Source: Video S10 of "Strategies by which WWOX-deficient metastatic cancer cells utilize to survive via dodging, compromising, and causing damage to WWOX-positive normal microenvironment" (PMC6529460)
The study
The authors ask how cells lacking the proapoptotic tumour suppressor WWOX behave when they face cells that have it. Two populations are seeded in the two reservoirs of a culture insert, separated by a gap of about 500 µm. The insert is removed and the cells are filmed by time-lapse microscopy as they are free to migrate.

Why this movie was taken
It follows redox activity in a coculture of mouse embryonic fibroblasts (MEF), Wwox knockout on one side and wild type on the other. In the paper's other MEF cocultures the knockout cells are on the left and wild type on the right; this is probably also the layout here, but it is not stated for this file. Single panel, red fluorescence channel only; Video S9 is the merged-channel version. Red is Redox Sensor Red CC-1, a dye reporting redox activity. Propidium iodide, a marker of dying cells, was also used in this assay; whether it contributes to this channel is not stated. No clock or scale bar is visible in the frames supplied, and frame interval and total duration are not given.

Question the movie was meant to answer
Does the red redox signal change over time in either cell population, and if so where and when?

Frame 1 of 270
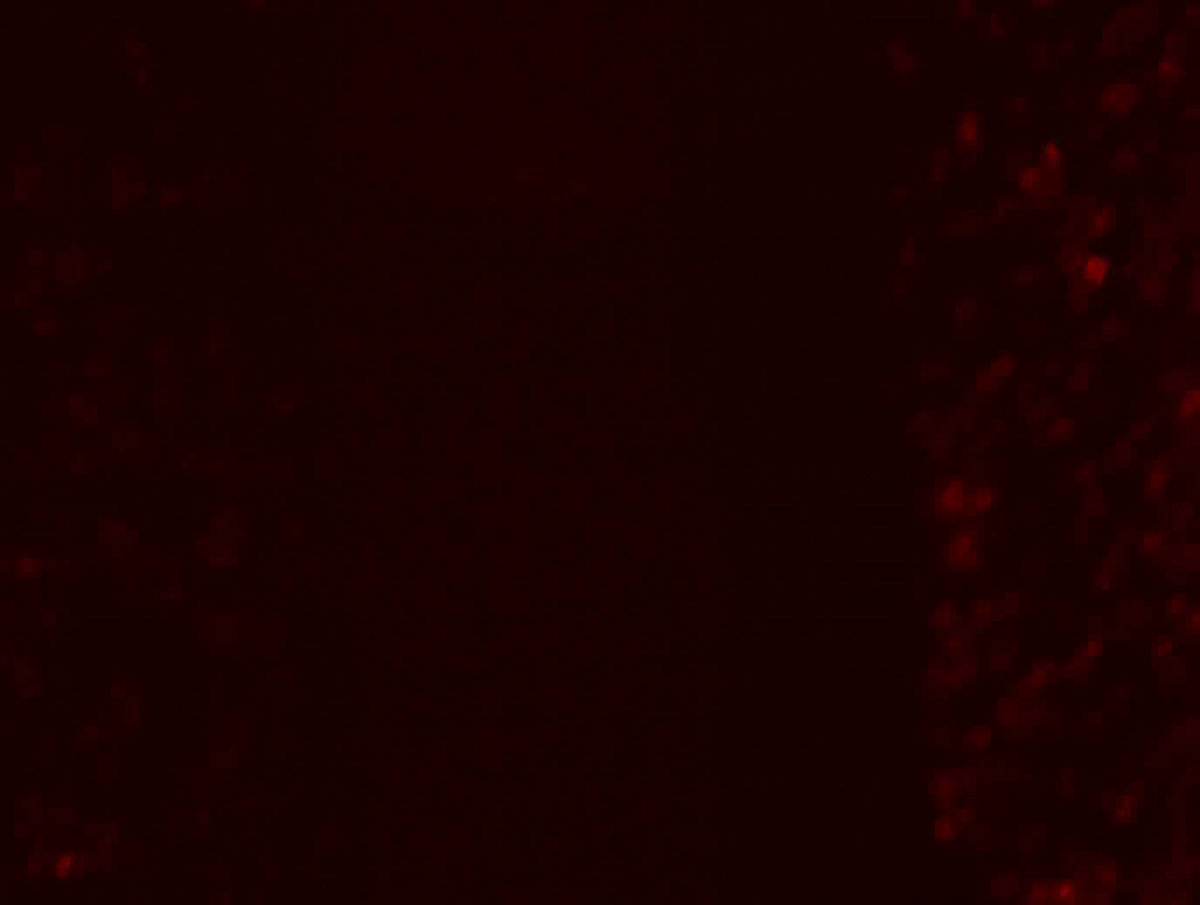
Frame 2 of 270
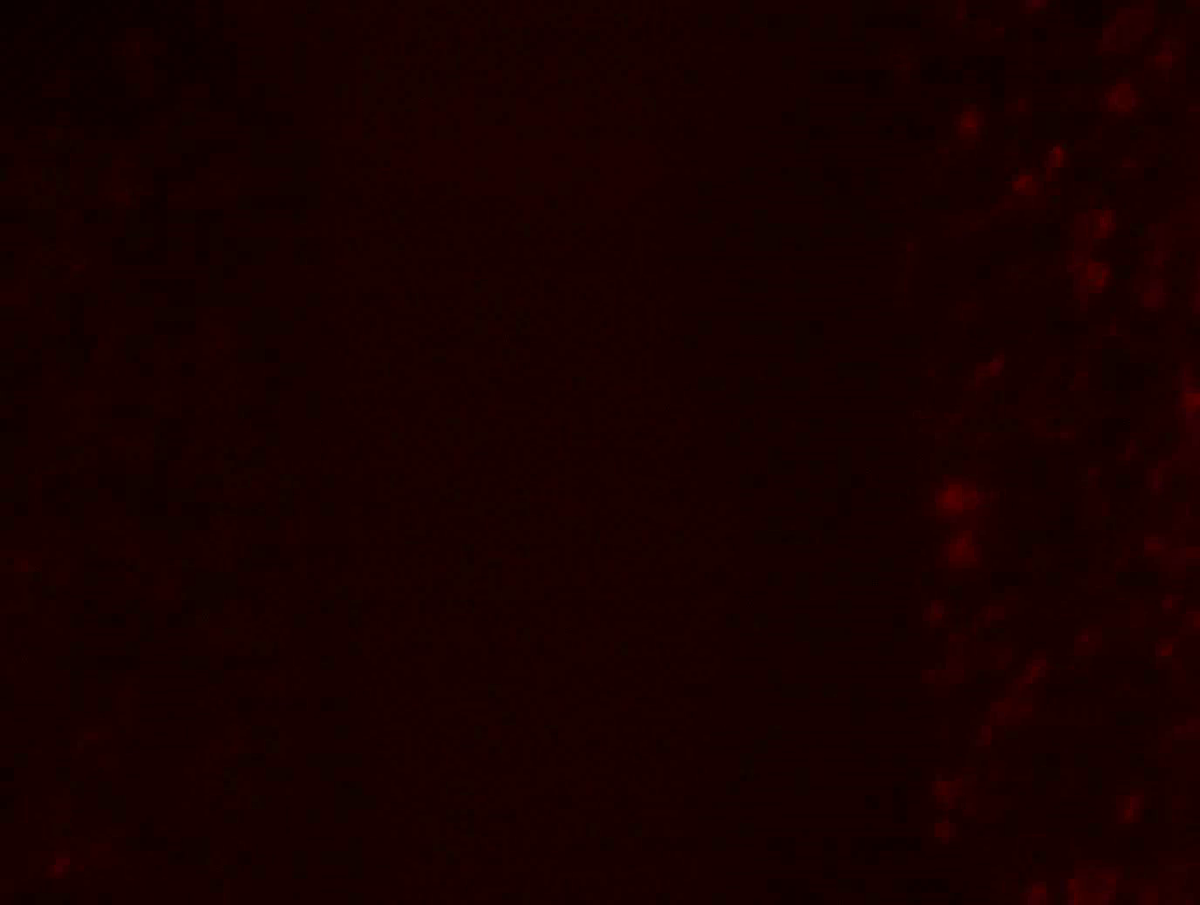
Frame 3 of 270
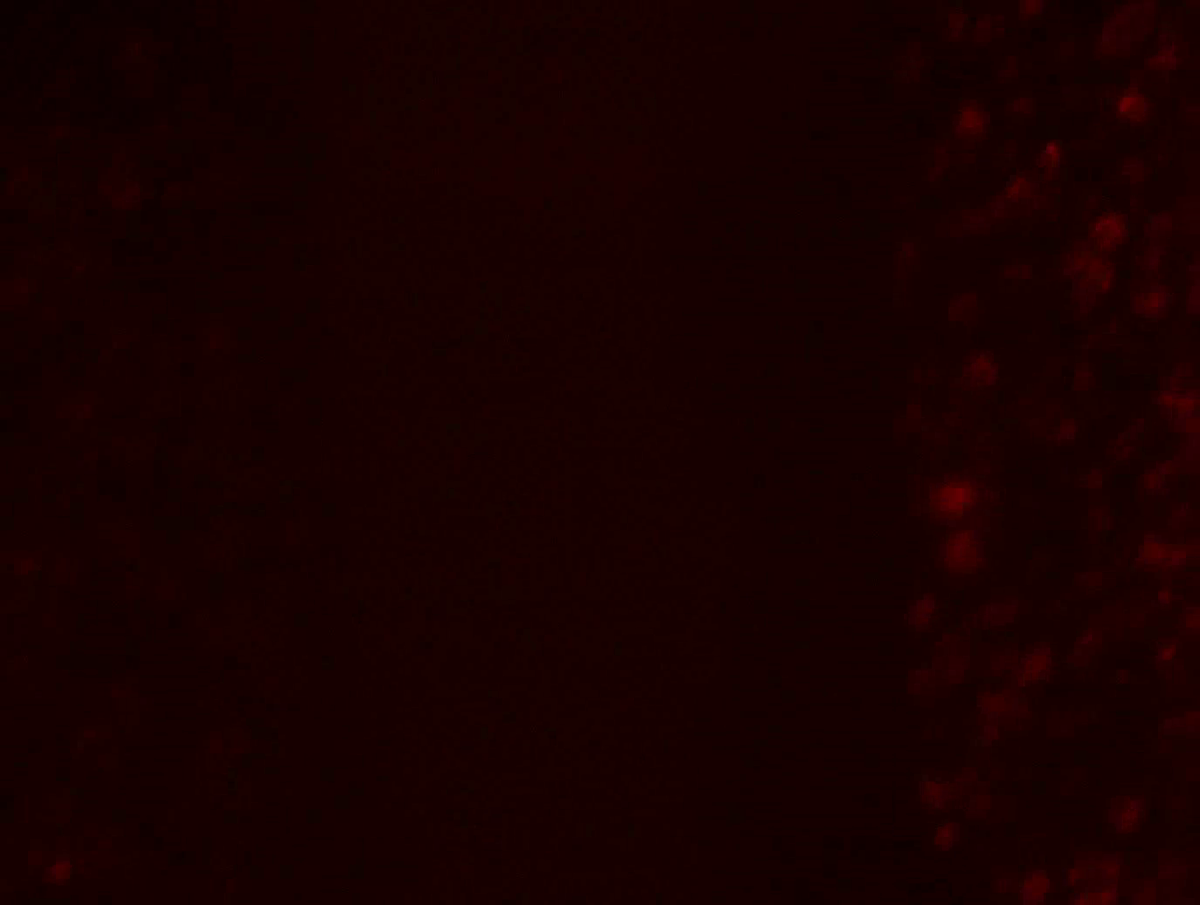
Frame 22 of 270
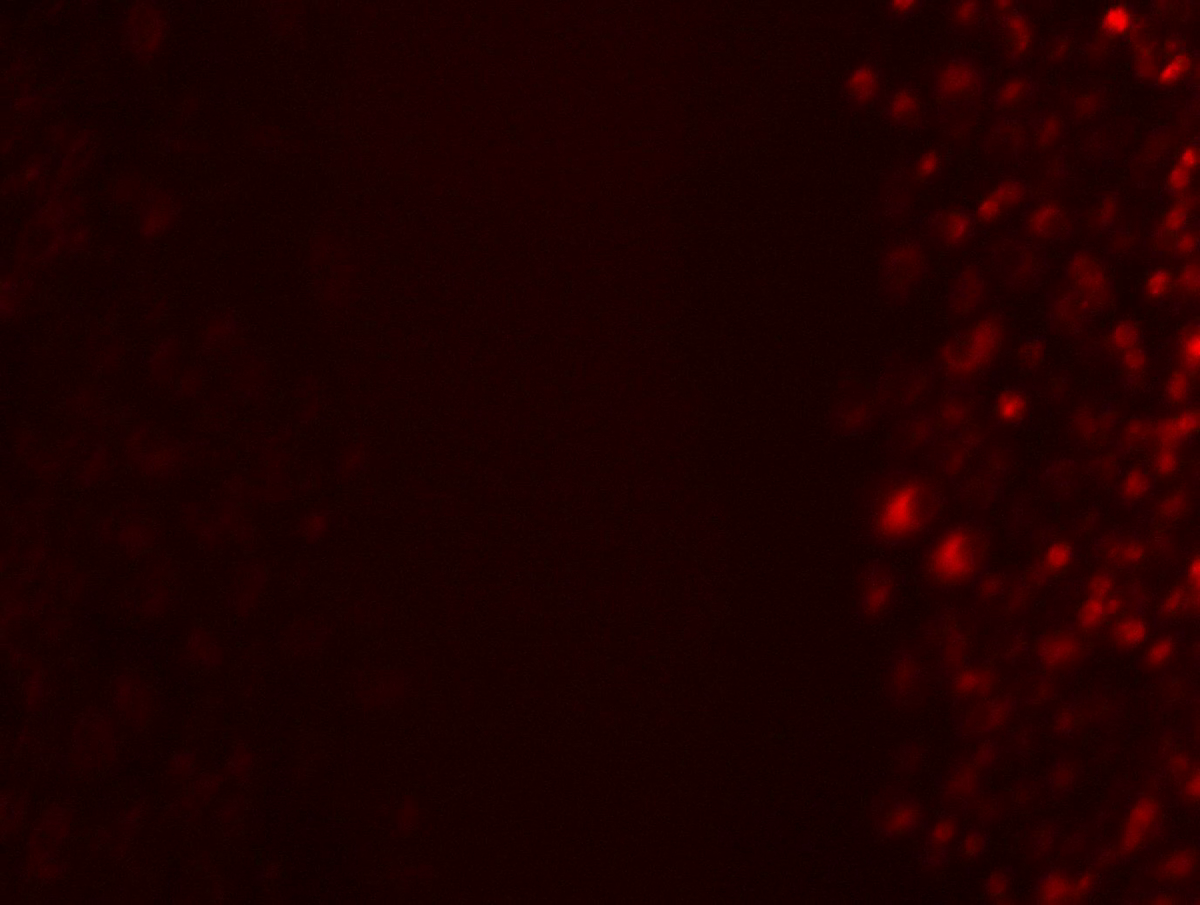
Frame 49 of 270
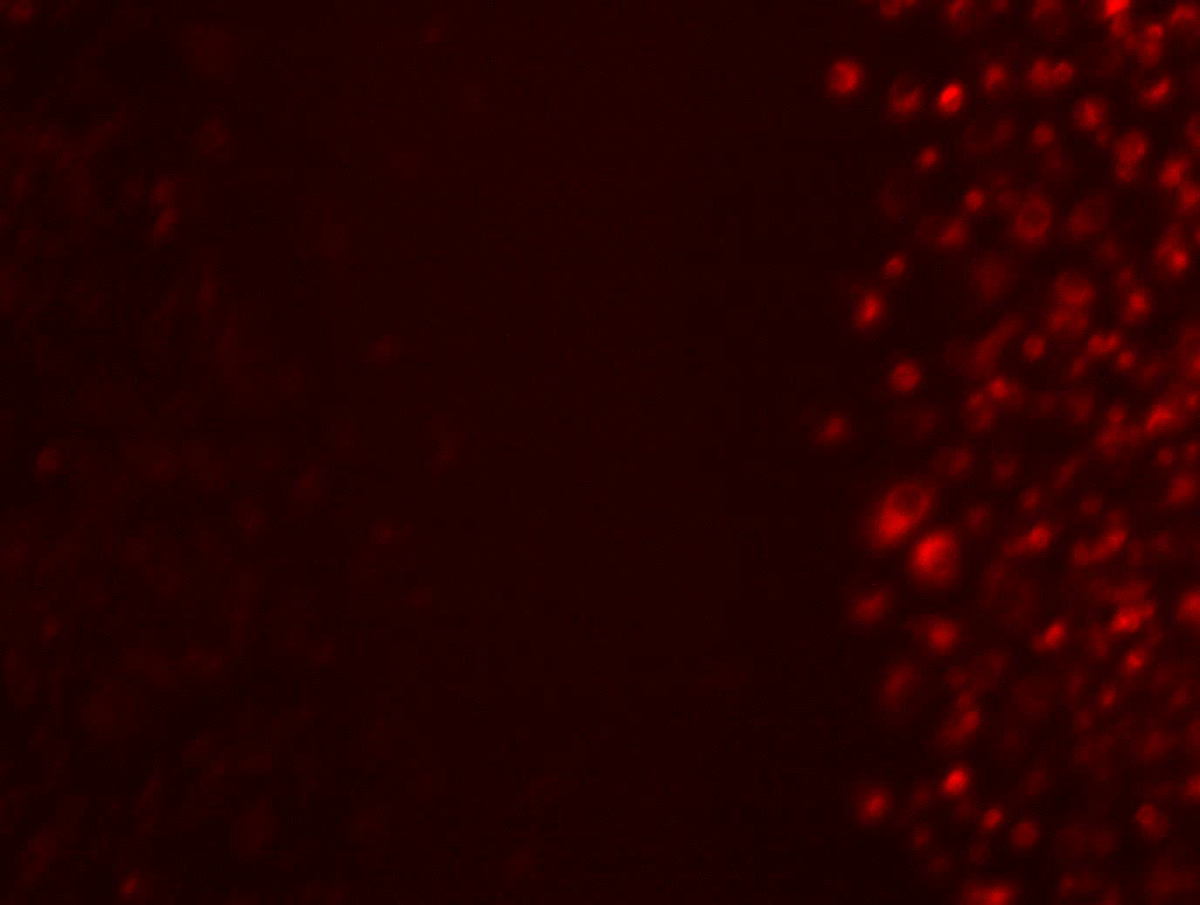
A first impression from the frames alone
The most heavily labelled, large margin cell waits over 200 frames and then probably divides three ways. Seen: this cell is among the brightest from the first frames, is larger than most neighbours, keeps a single dark nuclear region, rounds at about frame 208-216, becomes lobed at 225 and is replaced by several dimmer bodies by 231. The notes report three rounded bodies in transmitted light. Established knowledge: multipolar divisions are common in polyploid cells or those with extra centrosomes, which cultured MEFs often are. Inference: its high signal may reflect a large tetraploid cell with more organelles, or an oxidative burden linked to a long interphase or failed earlier division. Either would mean that the brightest living cells are a ploidy or stress class, not a population-wide redox response.

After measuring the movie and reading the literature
Large bright fibroblast splits three ways, then partly re-merges
One of the most strongly red-labelled cells in a fibroblast culture stayed undivided for about 210 frames and then divided into three cells, two of which probably merged again; a similar division was seen in the control culture without knockout cells.

What could not be tested comes first: there is no DNA, centrosome or membrane marker, so ploidy and true re-merger are inferred.

The cell sits at the right (wild-type) margin, has one visible nucleus, and is first or second in local red content at 12 of 13 sampled frames. It does not divide before frame 211. A dead body settles on it between about 166 and 206, which the red-only movie hides. It rounds at 212 and cleaves at 225. In the merged version, S9, three smooth, separately rimmed bodies appear at 226-228 and all respread. The neighbour that could mimic a third daughter stays separately visible, and red is roughly conserved, as a lower bound because of saturation. The lobes at 222-224 are debris, not daughters.

The first reader missed what follows: from 236 to 254 one daughter's signal joins another's. A second S9 cell splits three ways at 183, and one in the wild type versus wild type control at 189; both then show two bodies joining. A further control event is only probable. In all, 3 of 11 large or bright round cells I chose to follow divided clearly in three. Knockout neighbours are not needed. Several other cells did not fit: three in S9 blebbed after long rounding, and one control cell respread undivided.

The likeliest explanation is tripolar mitosis in a polyploid or extra-centrosome cell with failed separation of two daughters. Tetraploid mouse fibroblasts are known to divide this way (PMC3208627, PMC3248137).

The brightness argument is weaker. Measured from its transmitted-light rim, this cell has 2.9 times the volume and 2.9 times the red of the one clear two-way dividing cell, so size alone would do, although saturation hides some of its red. Across cells the size relation is loose, and the second tripolar cell is dim. Bright cells do not explain away the population response: the pair holds 7-9% of right-side red, and the mean without it rises from 5.0 to 23.2.

The paper passages, Figs 3, 6, S3 and S8 and the legends I examined show no three-way division. This is a well-resolved case of a known behaviour. Its use is a caution that total CC-1 per cell should be normalised to size or DNA content. A DNA, centrosome and membrane reporter, with a full mitosis count in both cultures, would decide.

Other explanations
1. Two-way division plus a neighbour (0.03). The neighbour stays separately visible; three bodies appear from one round outline within two frames.
2. Apoptotic fragmentation (0.02). For: 3 of 8 followed S9 cells bleb after long rounding. Against: A's three bodies are smooth and respread.
3. A dead body counted as a daughter (0.02). It settles on A at 166-206 and is seen separately at 226-240.
4. The attached corpse caused the abnormal division (0.1). For: both S9 tripolar cells carry debris. Against: so does the two-way cell. Untested.
5. Diploid cell with an abnormal spindle after delayed mitosis, not polyploid (0.25). For: prolonged rounding is common here. Against: A's size. Untested without DNA.
6. Induced by knockout cells or by the assay (0.1). Knockouts are not needed: 1 clear control case. Dye or light toxicity affects both cultures and is not excluded; it could also explain the arrested and blebbing cells.
7. Bright cells are an oxidative-stress class (0.2). Untested.
8. Bright cells explain the whole right-hand rise: refuted. A and B hold 6.7-8.9% of right-side red; the mean without them rises from 5.0 to 23.2 and the median spot peak from 19 to 78. Background also rose, 24 to 44, so how much is redox is unresolved.
9. Re-merger is overlap of flattened daughters (0.3). Not excluded without a membrane marker.

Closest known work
Nearest opened: PMC3208627 (passages). Live imaging of drug-induced tetraploid MEFs and 3T3 cells; multipolar mitosis in 15-18% of 3T3 controls and 38% of p53-null tetraploid MEFs. Same: mouse fibroblasts dividing multipolarly. Differs: induced binucleate cells, no redox dye. Left as new: only that this occurs, untreated, in these CC-1-labelled wild-type MEF cultures, with probable joining of two daughters.
PMC3248137 (passages): tetraploid mouse fibroblasts mostly divide multipolarly, with longer mitosis.
PMC2289843 (passages): prolonged metaphase in multipolar divisions of human lines; a tetrapolar metaphase can give three nuclei.
PMC12837461 (passages): tetraploid cancer cells and yeast are larger with more mitochondria and ROS-dye signal; close to the brightness idea, but no division of dye-labelled MEFs.
PMC10613160 (keyword search): Wwox-null MEFs escape senescence; no multipolar passage returned.
Abstracts only: PMC6721694 and PMC3382600 (multipolar or multi-daughter division under heat or confinement); PMC4891019 (cytokinesis regression and multipolar mitosis).

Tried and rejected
Automatic round-cell detection gave many dead cells and debris; used only for candidates. Watershed division among daughters failed before 234. Red half-maximum diameters depend on brightness, so they were replaced by halo fits; that fit failed on the second tripolar cell. Red half-maximum sizes in S12 were unreliable (20-48 px), so no cross-movie size comparison is made. A missed early division, repeated frames and a hidden neighbour were checked and rejected. Followed to the end, three large S9 cells blebbed rather than dividing. A full census of mitoses was not done.

